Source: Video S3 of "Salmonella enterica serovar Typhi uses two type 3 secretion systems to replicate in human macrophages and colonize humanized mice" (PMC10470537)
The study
The authors infect human macrophages with S. Typhi strain Ty2, wild type or lacking one or both type 3 secretion systems or single effectors, and follow the bacteria inside the cells over time.

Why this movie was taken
It shows the wild-type strain in primary human blood monocyte-derived macrophages (hMDMs); a companion movie shows a mutant. Grey is phase contrast of the adherent host cells. Bacteria carry the two-colour plasmid pFCcGi: mCherry (red) is made constitutively; GFP (green) is induced with arabinose before infection only, so existing GFP is shared out among daughter bacteria if they divide. Overlapping red and green look yellow. Cells were exposed to bacteria for 30 min, then kept in gentamicin to kill extracellular bacteria. Single panel, Incucyte S3, 20x; scale bar 200 µm, field 0.36 x 0.33 mm. The printed clock (hours post-inoculation) runs from 02:00 to 31:00 over 30 frames, so about 1 h per frame.

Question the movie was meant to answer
Do wild-type bacteria multiply inside primary human macrophages, judged from the red and green signals over time?

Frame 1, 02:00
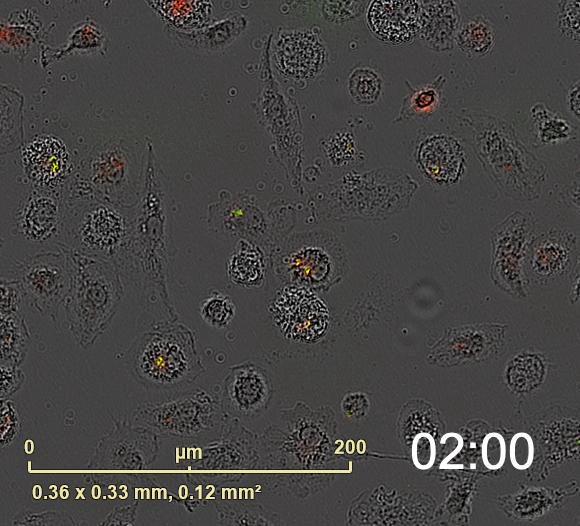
Primary human macrophages have taken up S. Typhi, and the contest between host killing and bacterial growth is just beginning. Macrophages engulf bacteria, or are invaded through the bacterial T3SS-1. The bacteria then usually sit in a vacuole that the host tries to acidify and fuse with lysosomes, while Salmonella remodels it, partly through T3SS-2. Gentamicin limits growth outside cells, so new bacteria should mostly come from intracellular division. Dividing bacteria keep making mCherry but halve their stock of pre-made GFP each generation, so replication should appear as expanding mCherry with fading GFP. Non-dividing bacteria should keep both, and killed ones should eventually lose both.

At 2 h, only a minority of macrophages hold clear bacterial signal, in one or a few compact clusters within the granular cell body. Most clusters carry both GFP and mCherry, as expected of bacteria that have divided little since induction; one is mainly GFP. Several cells, including a shrunken, spiky one, show a diffuse mCherry-channel haze without GFP. This early, that is more probably autofluorescence or debris than replicated bacteria. The macrophages range from rounded and granular to flat or elongated, the usual heterogeneity of blood-derived cultures, and most look intact.

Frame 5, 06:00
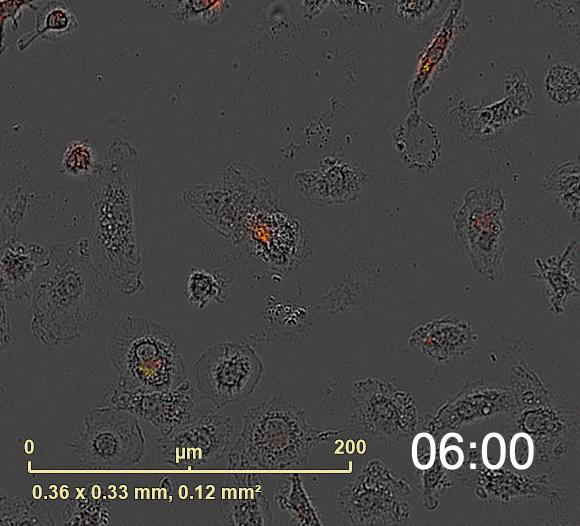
Macrophages are moving bacteria between cells and clearing damaged neighbours, while intracellular growth remains unconvincing. Near the upper right, an infected macrophage with a GFP-positive cluster is drawn toward an elongated neighbour that already has mCherry-channel haze. By 5 h it is a hollow ring tethered to that neighbour, which now holds a GFP-positive focus at its near end, and by 6 h a cluster with both reporters. Probably the neighbour engulfed part of a dying cell with its bacteria still inside, so a newly positive macrophage need not mean bacterial multiplication.

The same may have happened twice by 3 h. At the upper left, a GFP-rich macrophage is reduced to a granular trail, and the hazy macrophage beside it now carries GFP; it then contracts, and the GFP fades while the haze stays. In the centre, one of two touching infected macrophages is left as granular remnants, with bacterial specks reaching into the survivor's near side. The survivor's mCherry rises only by about a third from 2 to 6 h while its GFP-to-mCherry ratio falls by about a third, compatible with acquired bacteria, limited division or GFP loss. Fewer macrophages remain, mostly after a drop by 3 h, through death, detachment or migration.

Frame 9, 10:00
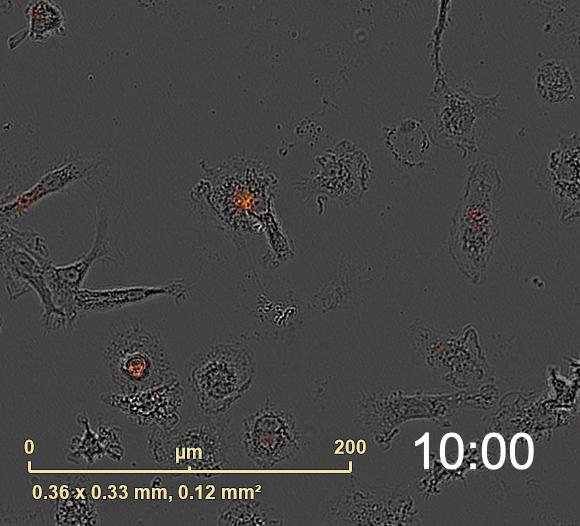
The infected macrophages stay motile and mostly hold their bacteria steady, with only a slow mCherry gain in the central cell. That cell's cluster brightens by about a fifth between 6 and 10 h and still contains GFP, so a slow start to division is possible but not proven. One small mCherry focus rides inside a macrophage at the right through four hours of reshaping without growing, consistent with bacteria that persist, or with host haze.

The sharpest change is in the lower-left macrophage. Its cell body, spread beside a clear oval until 9 h, contracts by 10 h into a small, rounded mass inside a thin skirt, and its cluster's GFP halves while mCherry stays level. Division would take longer and add mCherry, so stacking of the contracted host, focus or acid quenching fits better.

The central cluster lies beside a smooth oval, probably the host nucleus, at the base of a narrow, signal-free extension. That extension may be part of the infected cell rather than a partner, so no transfer need be assumed. The upper-right carrier's body leaves the field, but its long process stays in view, now touching a signal-free macrophage beside the old ring.

The contracted, mCherry-hazy macrophage at the upper left re-spreads and elongates, so its rounding was not death. A signal-free macrophage at the lower left does collapse.

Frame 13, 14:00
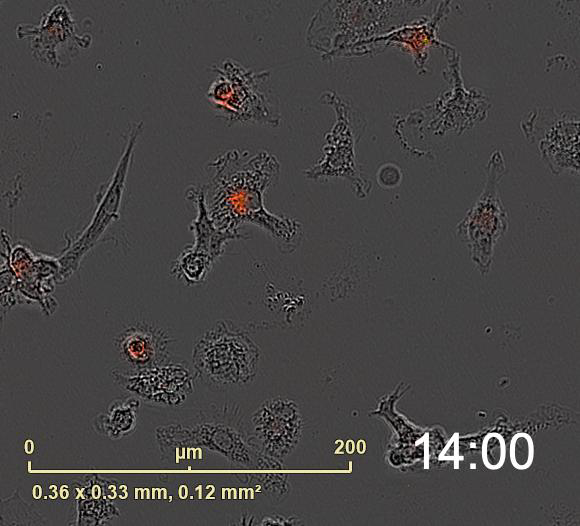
Infected macrophages crawl in and raise the field's mCherry, but the central cell's bacteria also gain signal where they are. From 11 h, two carriers enter from the top, elongate side by side, then part by 13 h. One is probably the upper-right carrier returning, because its GFP focus comes back into view along the same long process. By 14 h the other holds bright, GFP-poor mCherry streaks beside a rounded space, while the returning carrier keeps both reporters. The streaks could reflect divided bacteria, but also degraded ones, folded host membrane or mCherry released into host compartments.

The best candidate for growth is the central macrophage. Its cluster gains roughly half its mCherry again between 10 and 14 h and widens modestly, while its total GFP changes little, as expected if bacteria divide slowly and share out their old GFP. Spreading alone would widen the cluster but not add mCherry. A signal-free macrophage joins it by 12 h without visibly acquiring bacteria.

The lower-left host stays contracted. GFP reappears at 11-12 h and is weak again by 13-14 h, so its loss at 10 h was not dilution; focus, host contraction or reversible quenching fits better.

At the right, the small mCherry focus does not expand. Near it, a macrophage contacts the old ring, now an open arc, probably beginning to clear it.

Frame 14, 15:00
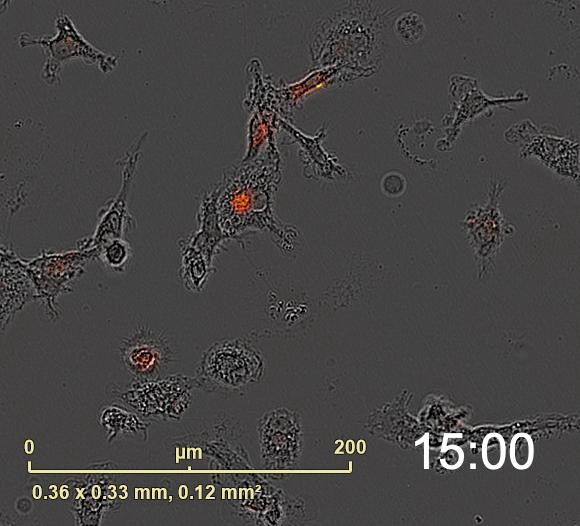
The infected macrophages are gathering into contact, so over this hour bacterial signal is concentrated by host movement more than by growth. The two carriers that parted by 13 h meet again: the one retaining GFP probably travelled about 70 µm in the hour, its bright dual-reporter focus identifying it. The streaked carrier stretches to the central macrophage's edge, and a signal-free neighbour extends a process to the same junction. Chemokines or debris could attract them, but chance contact is possible. No bacteria visibly cross.

The central cluster stays compact beside a clear, smooth oval, probably the nucleus. It gains only a few per cent in mCherry and still contains GFP, which argues against rapid multiplication but is too short a step to judge slow division. The neighbouring carrier's sharp streaks become a softer patch as its body changes shape, so they probably reflected host folding or compartment geometry rather than bacterial growth. The lower-left host stays contracted around its mCherry.

The macrophage touching the old ring moves away and leaves about half of it behind, so clearance was partial.

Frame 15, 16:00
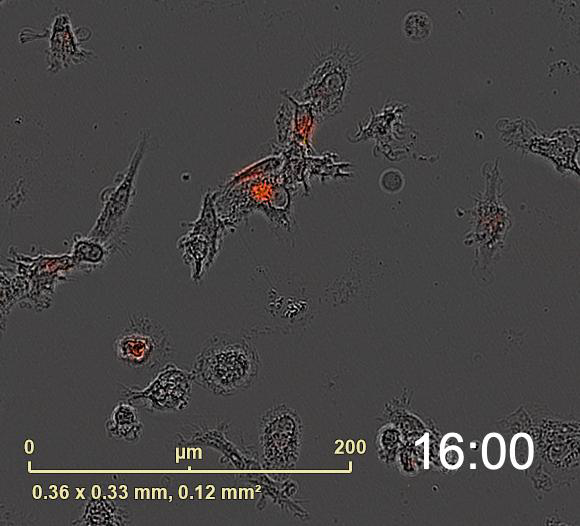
The infected macrophages pull into a tighter chain, and their bacteria move with them without clearly multiplying over the hour. The streaked carrier now lies along the central macrophage's upper edge, its mCherry drawn into thin bands that follow its folded margin, again suggesting host shape rather than bacterial growth. The two signals are now nearly adjacent but distinguishable, so transfer or engulfment is not shown. The central cluster and the nucleus-like oval shift together as the host reshapes. The cluster stays about the same size and keeps some GFP, so a burst of division is unlikely.

The other carrier closes in, trailed by a signal-free macrophage that narrows from its spread form. Its GFP focus weakens sharply without matching mCherry expansion, better explained by focus, reorientation or quenching than by one hour of dilution.

A signal-free macrophage, probably the one that left the old ring, now covers most of it, leaving fragments beside it, so clearance may be resuming.

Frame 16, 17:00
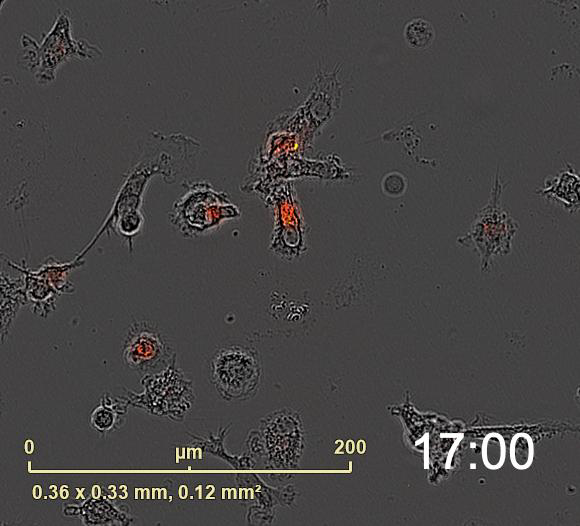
The macrophage chain comes apart, and its bacteria are redistributed by host movement without a clear gain over the hour. A rounded macrophage just detached from the chain holds an mCherry patch with little GFP. It is probably the streaked carrier, its thin bands gathered as the cell contracts. It lies close to where the signal-free partner was, so transfer to that cell or engulfment cannot be excluded in an hourly gap.

The central macrophage narrows and elongates, its nucleus-like oval at one end. Its cluster stretches along the cell but retains GFP specks, so the longer signal fits host shape better than rapid division. In the upper carrier the dual-reporter focus is bright again, supporting focus, orientation or quenching rather than dilution as the cause of its earlier dimming.

The lower-left host stays rounded around its mCherry. Near the left edge, a signal-free macrophage pulls away from an mCherry-hazy neighbour, leaving a long tether.

The macrophage that lay over the old ring is gone, leaving a granular patch and a short arc, so clearance there is incomplete.

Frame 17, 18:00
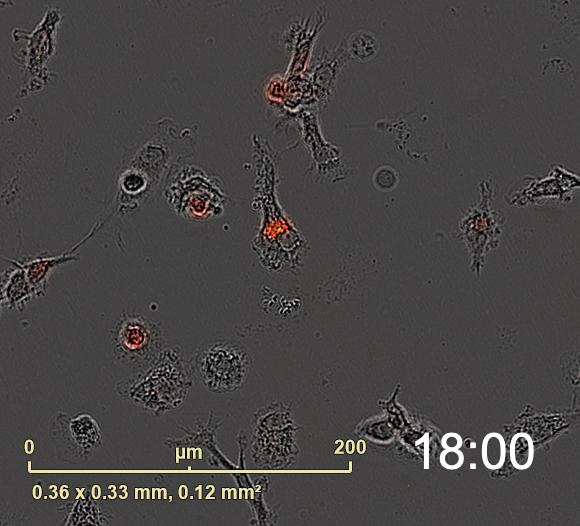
The macrophage chain separates further, and the central cell's bacteria regroup without increasing. As that macrophage releases its neighbours and elongates, its stretched signal gathers into a compact patch beside the nucleus-like oval, no larger than before, with GFP specks still visible. The earlier lengthening was therefore host shape, and these bacteria have not diluted all of their GFP away.

The upper carrier withdraws from the central cell with the signal-free macrophage still attached. Its mCherry now lies in a rounded lobe and a thin arm, and its GFP focus is no longer visible. That focus has weakened and returned before, so focus or quenching remains likelier than an hour's division. The haloed lobe may be a thick, rounded part of the host. In the detached macrophage, GFP-poor mCherry becomes confined to a ring-like compartment, possibly a phagosome holding degraded bacteria or debris.

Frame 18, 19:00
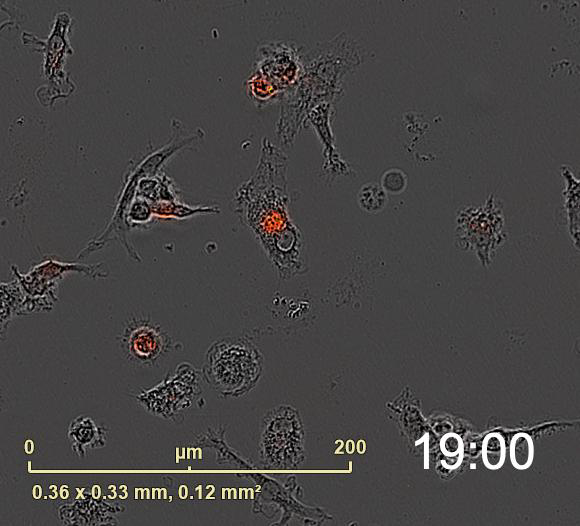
The infected macrophages keep reshaping and meeting neighbours, and their bacteria are rearranged without a clear increase. The detached carrier moves against the nearby signal-free macrophage, which bends into a thin arc around it, while the carrier sends out a long process on its far side. Its mCherry changes from a ring to a band along the contracted body, still with little GFP. The dark, rounded body previously held by or lying on the partner now sits beside that band, but no bacterial transfer is visible.

The upper carrier retracts its thin arm and rounds into two lobes. Its GFP focus reappears beside mCherry, strengthening focus, orientation or quenching as the reason it vanished. The central macrophage spreads its upper part, yet its juxtanuclear cluster remains compact, about the same size and with a few GFP specks, consistent with persistence or, at most, slow division.

Correction: the detached carrier's ring was not demonstrably a stable phagosome, since it disappeared as the host elongated.

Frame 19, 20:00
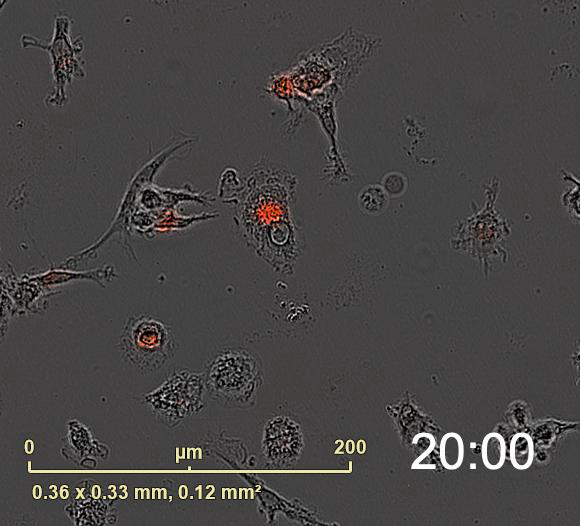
The macrophages spread and send out processes, and the central cell's bacteria gain signal as their host flattens. The central macrophage pulls in its upper extension and flattens into a broader sheet, with a looped protrusion or small fragment at its edge. Its juxtanuclear cluster becomes wider and more ragged, with few GFP specks, and its total mCherry rises by almost a fifth. Flattening would spread the same bacteria over a larger area but should not by itself add signal, so slow division contributes, or the flatter cell holds more bacteria in focus; one hourly step cannot separate them.

Beside the thin, arched partner, a second process extends toward the central cell without signal, while the mCherry band below breaks into streaks. The upper carrier's lobes flatten against its signal-free partner, and its GFP focus dims again, as it has before. The lower-left host spreads a thin skirt around its compact mCherry, so that macrophage still looks viable.

Correction: the "dark, rounded body" by the detached carrier is not clearly cargo; two such bodies now sit at the bases of the two processes, so they may be nuclei or thick cell bodies, possibly of two cells.

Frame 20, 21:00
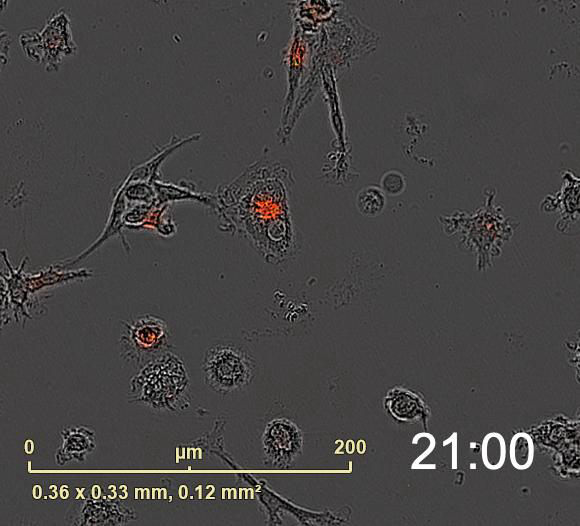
The infected macrophages reshape and regain contact, while their bacteria persist without clear multiplication. The central macrophage spreads a broad lamella toward the arched pair, taking in or smoothing over its looped protrusion, and meets the upper process there. Its juxtanuclear cluster stays about the same size and GFP specks are again evident, so their scarcity last hour was not lasting dilution. No bacteria cross the contact.

The pair's lower process retracts into a knob, folding the mCherry streaks into a short wedge with it. Two smooth ovals now stand out, favouring nuclei of two closely packed cells.

The upper carrier moves toward the field's edge and its signal separates: mCherry haze stays in the haloed body, while a dual-reporter focus lies in a long, thin cell or process. The lower-left host retracts its skirt as a signal-free neighbour moves in, but keeps its compact mCherry body.

Correction: the upper carrier's "two lobes" may have been two macrophages, only one carrying the GFP-positive bacteria.

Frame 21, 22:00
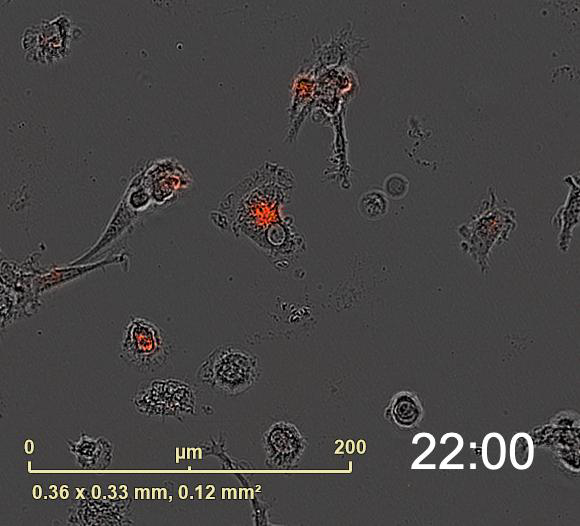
The arched pair lets go of the central macrophage and retracts its processes, carrying its bacteria along without clear multiplication. The pair contracts into a rounded front with a long tail, and its GFP-poor mCherry wedge moves to the front as curved bands. Cytoskeletal contraction probably drives this; it is too fast and too coherent for growth. One dark oval lies behind the mCherry-bearing body, still compatible with two closely packed cells.

The central macrophage indents one margin. Its juxtanuclear cluster, with sparse GFP and ragged, radiating edges, holds slightly more mCherry than an hour ago and about half as much again as at 15 h. Such a gradual gain fits slow division inside this one cell; the brief contact left no visible transfer.

The upper group moves back into view and rounds up, showing mCherry in two bodies: one retains some GFP, while the other has a GFP-poor arc along its haloed edge. The lower-left host separates from its neighbour, still carrying compact mCherry.

Correction: the central cell's looped protrusion was not clearly absorbed at 21 h, since a similar one again marks that margin.

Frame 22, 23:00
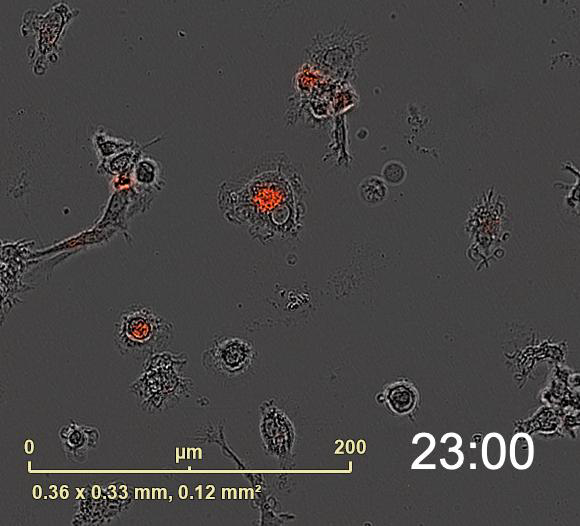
The left-hand macrophages rearrange into a tighter group, which repacks their mCherry without clearly multiplying bacteria. The arched pair's rounded front comes apart into a spread, angular lobe and a haloed round body. Its curved mCherry bands gather into a compact, GFP-poor focus at their junction, more probably through host contraction than growth. The neighbouring process with mCherry haze now lies along the group's tail. It may have been drawn in, but overlap hides whether the cells have fused or exchanged bacteria.

The central macrophage relaxes its indented margin and spreads more evenly. Its juxtanuclear cluster becomes rounder and more uniformly filled with mCherry puncta, with GFP sparse. Repacking explains this hour's change, but the cluster now holds about two-thirds more mCherry than at 15 h, so slow division is the likelier reading of the longer trend.

The lower-left host puts out its skirt again around compact mCherry, so it is still active. Signal-free macrophages spread at the lower right, adding cells but no visible bacteria.

Correction: the arched "pair" may contain more than two cells, since at least three bodies now appear.

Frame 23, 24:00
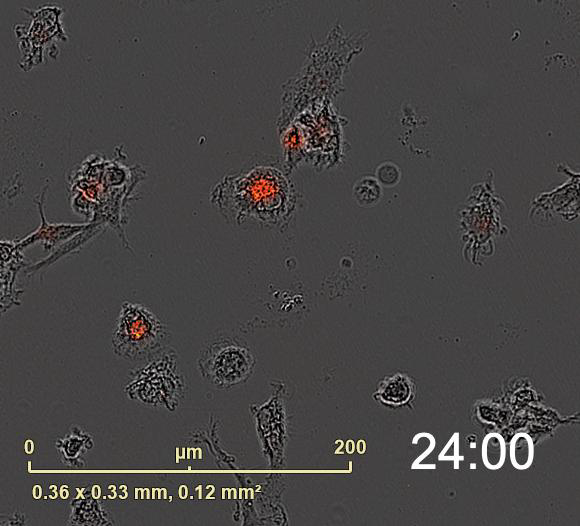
The upper macrophage group crawls back to the central infected cell, so mCherry is concentrated this hour by host migration rather than bacterial growth. Its bodies advance almost 40 µm, roughly where a narrow process pointed an hour ago, while a broad, largely signal-free sheet trails behind. The brighter mCherry focus becomes a small, rounded patch at the group's edge, and the second body's signal is fainter. The margins nearly touch, but no bacteria visibly cross.

The central macrophage draws in part of its lamella. Its juxtanuclear cluster now partly covers the smooth oval but keeps about the same mCherry as an hour ago, with GFP specks still present, so its growth is slow or intermittent rather than a rapid expansion.

The left-hand group packs into a rounded mass, refolding its mCherry focus into curved bands. The hazy neighbour on its tail now stands apart with its own process, arguing against fusion. As the lower-left host begins to re-spread, its cluster becomes more irregular, regains a little GFP and holds nearly twice the mCherry it had at 10-11 h. Slow division there is plausible, although its earlier GFP loss was not dilution alone.

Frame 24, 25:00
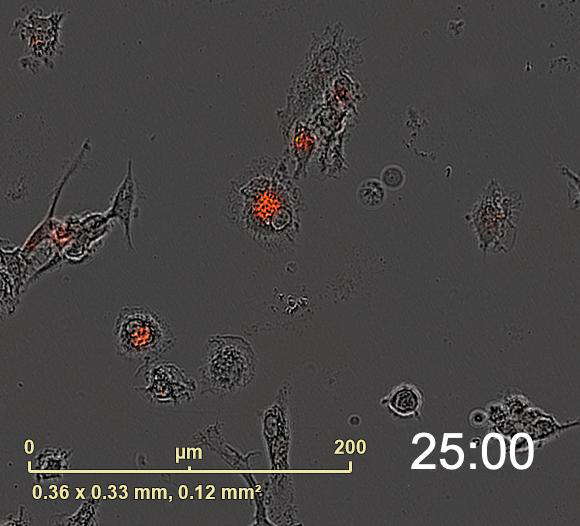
The left-hand macrophages pull apart into separate cells, showing that their mCherry was moved by host contraction and traction rather than spread by growth. The rounded mass draws back toward the hazy neighbour and elongates, while a signal-free, spindle-shaped macrophage stays tethered at its far end by a thin bridge. The GFP-poor mCherry focus now lies where the group meets the hazy neighbour, which has sent out a long process. Overlap there makes transfer possible, but none is visible.

The central macrophage spreads evenly all round, and its smooth oval is fully exposed again beside the bacteria. The cluster, about 20 µm across with sparse GFP specks, keeps the same mCherry through this change of shape and has been level since 23 h. That rules out rapid division now, but it does not undo the gain of about two-thirds since 15 h. A process from the upper group now reaches this cell's margin. The carrier's focus in that group shows GFP specks again, so its bacteria had not diluted the reporter away.

The lower-left host rounds and spreads around its cluster, which now lies beside a clearer oval, probably its nucleus.

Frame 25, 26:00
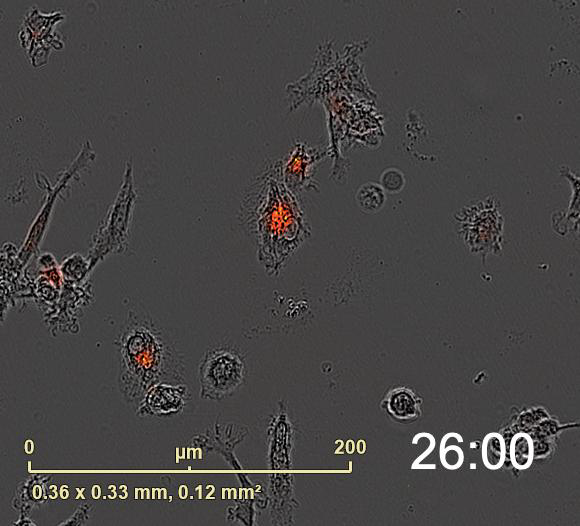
The infected carrier separates from the upper group and settles against the central macrophage, bringing two bacterial loads together without either clearly growing this hour. It is now a small, distinct cell about 15 µm from its last position, its focus still dual-reporter, while its former companions pull away with only faint mCherry. The central macrophage narrows and extends a ragged tail away from this contact. Its juxtanuclear cluster lengthens slightly with the cell and keeps GFP specks, so deformation explains the change better than division. No bacterial transfer is visible.

In the lower-left host, the nucleus-like oval and the bacteria separate as the cell elongates. The cluster holds no more mCherry than an hour ago, and GFP is more evident within it, so some of its bacteria have not diluted the reporter away. The left-hand group contracts into rounded bodies around its GFP-poor mCherry, while the tethered, signal-free macrophage broadens.

Correction: the process reaching the central cell at 25 h probably belonged to this separate carrier rather than to the group as a whole.

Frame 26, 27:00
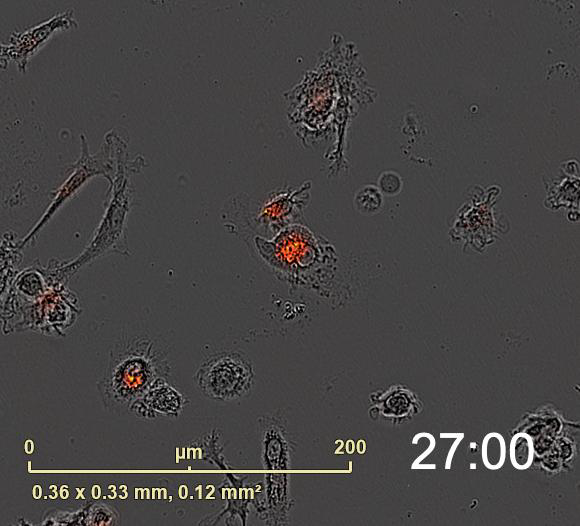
The two infected macrophages migrate together, carrying both bacterial loads with them and neither clearly growing this hour. The central cell advances about 20 µm and spreads a thin lamella ahead. The smaller carrier follows about 30 µm and swings around its rear, where the central cell's margin becomes a smooth arch. That may reflect tension or a fold, but is not engulfment, as both cells remain distinct. The juxtanuclear cluster stays about 20 µm across with GFP specks, and the carrier also keeps a trace of GFP, so host movement explains the change better than division.

In the lower-left host, which rounds up, the bacteria stay compact with clear GFP specks, so any division there has been uneven or limited. In the left-hand group, the signal-free macrophage stretches to meet the hazy neighbour's tip, forming an arch without visible bacterial transfer. The upper group packs together around faint mCherry.

Correction: the central cell's "ragged tail" at 26 h was probably its leading edge, since the cell has moved roughly that way.

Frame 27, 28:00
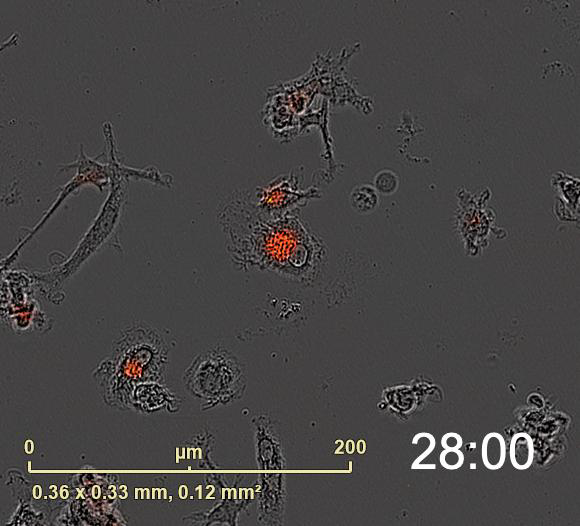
The central macrophage's bacteria gain signal again while staying juxtanuclear. The cell draws in part of the lamella it had pushed ahead, and a new thin sheet spreads beside its former rear, around the gap to the smaller carrier; which of the two cells owns it is unclear, so a reversal of polarity is not shown. Its smooth arch is gone, so that was probably a temporary fold. The cluster rounds up, now a little over 20 µm across, more evenly packed with mCherry puncta and with little GFP. Its total mCherry rises by about a sixth in the hour and is roughly twice that at 15 h. Repacking alone would not add signal, so slow division is now the likelier explanation, with improved focus possibly contributing.

The smaller carrier edges away with its own GFP specks, and its mCherry is no higher than at 24 h, so the two loads remain separate and behave differently. In the lower-left host, spreading exposes the nucleus-like oval beside a compact cluster that barely changes this hour. The left-hand group moves toward the field's edge with its mCherry gathered, and macrophages with mCherry haze enter from below, adding signal by migration.

Correction: the central cell's advance at 27 h was not sustained migration.

